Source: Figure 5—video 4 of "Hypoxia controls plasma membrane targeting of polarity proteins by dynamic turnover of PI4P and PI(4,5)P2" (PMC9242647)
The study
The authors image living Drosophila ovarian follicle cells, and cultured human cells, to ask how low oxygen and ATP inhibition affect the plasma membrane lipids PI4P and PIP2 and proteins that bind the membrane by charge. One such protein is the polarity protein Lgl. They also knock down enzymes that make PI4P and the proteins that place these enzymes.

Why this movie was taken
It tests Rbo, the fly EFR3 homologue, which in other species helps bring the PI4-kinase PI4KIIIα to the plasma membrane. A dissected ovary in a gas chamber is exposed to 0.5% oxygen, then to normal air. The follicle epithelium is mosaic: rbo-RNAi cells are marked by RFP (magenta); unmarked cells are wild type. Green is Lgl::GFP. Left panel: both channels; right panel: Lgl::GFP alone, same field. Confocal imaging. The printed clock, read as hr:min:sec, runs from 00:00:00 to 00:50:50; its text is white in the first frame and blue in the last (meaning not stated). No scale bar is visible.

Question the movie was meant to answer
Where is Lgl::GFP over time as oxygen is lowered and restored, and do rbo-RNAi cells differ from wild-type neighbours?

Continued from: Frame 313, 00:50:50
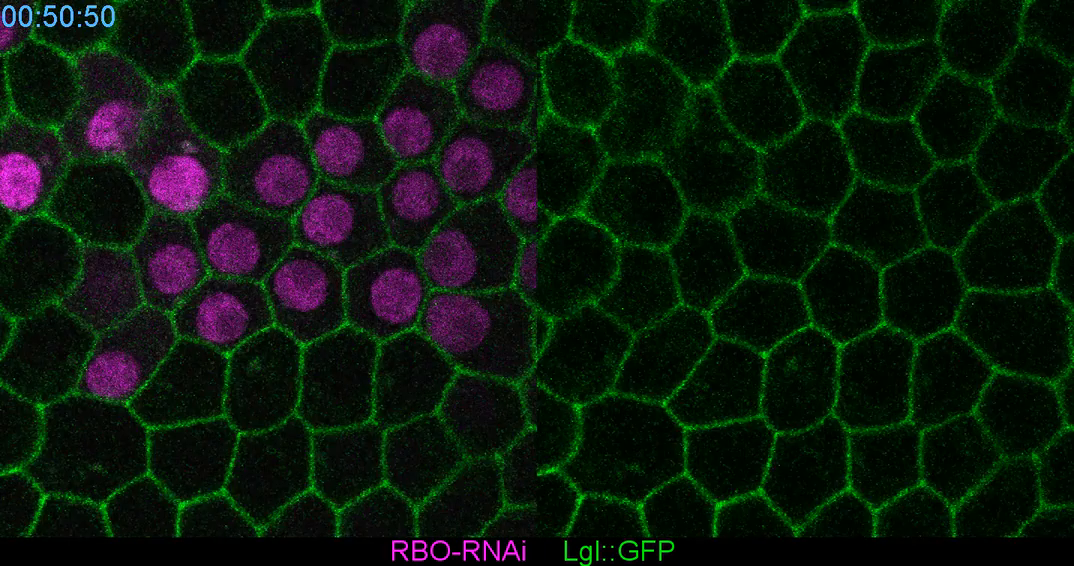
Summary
Follicle cells hold Lgl on their lateral membranes. From other work, Lgl's positively charged stretch is drawn to PI4P and PIP2, lipids whose synthesis needs ATP. Both genotypes start with continuous outlines (00:00). As hypoxia presumably bites, both begin to lose Lgl within ten minutes, and rbo-RNAi cells soon move ahead: their shared borders are half gone by about 10:00 and nearly gone by 16:00, while the cytoplasm fills. Wild-type borders are half gone by about 13:30 and vanish by about 27:00. The released pool then stays cytoplasmic and outside nuclei. After the clock turns blue (between 35:00 and 36:00), probably marking the return to air, wild-type cells recapture Lgl from about 39:00 and are brightly outlined by 41:10. The rbo-RNAi cells begin at about 42:00, have mostly continuous outlines by 45:30 and level off by about 48:00. Both genotypes hold nearly steady to 50:50, with clone borders about a quarter fainter than wild type. Rbo probably supports the pace of PI4P and PIP2 supply by placing PI4KIIIα, so its shortage shortens endurance and delays recovery. Neither the lipids nor ATP was imaged here.

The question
Lgl moves from lateral membrane to cytoplasm as oxygen falls and returns when it is restored. The rbo-RNAi cells differ from wild type mainly in timing. They lose half their border signal three to four minutes earlier and nine-tenths of it five to six minutes earlier (19:00: clone borders gone, many wild-type borders remaining). They regain it three and a half to four minutes later (41:10: wild type outlined, clone still cytoplasmic; 45:30: clone mostly outlined). They also regain less: clone borders carry a little over 90% of the wild-type signal at the start but only 70–75% at the end, though focus may contribute. The movie answers the question of location and genotype clearly for this one clone. It answers the mechanism only partly: gas timing is inferred, and no RFP-only control clone is shown. Companion movies of this study show sensors for PI4P and PIP2 also leaving the membrane in hypoxia and returning later in rbo-RNAi cells, which supports the lipid reading.

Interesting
1. Marked cells lose nuclear RFP from the first minutes, to well under half by 19:00, and regain it fully after the clock change, most of them about two minutes before Lgl returns. Full recovery rules out bleaching as the main cause. Nuclear import may fail and recover with energy; that cause is only moderately sure. The first two marked cells to regain Lgl were not early to regain nuclear RFP. Image an ATP sensor beside an import reporter in both genotypes.

2. Most of Lgl's return takes about three minutes once it starts in either genotype, whereas the same share of its loss takes about eight minutes in the clone and twelve in wild type; knockdown mainly lengthens the wait. Binding may switch on above a charge threshold. The timing is fairly sure, the threshold a guess. Measure Lgl against PI4P and PIP2 sensors in the same cells, varying knockdown strength.

3. One marked cell at the clone's edge, with clear nuclear RFP at 00:00, loses both its nuclear RFP and the dark nuclear gap in Lgl::GFP between about 27:00 and 37:00, before any border recovers, and shows only diffuse RFP at 45:30 and 50:50, although Lgl borders return. Losing both together fits a nucleus moving out of the optical section, but failure of the nuclear envelope is possible. Confidence is low. Z-stacks with DNA and nuclear-envelope markers would tell.

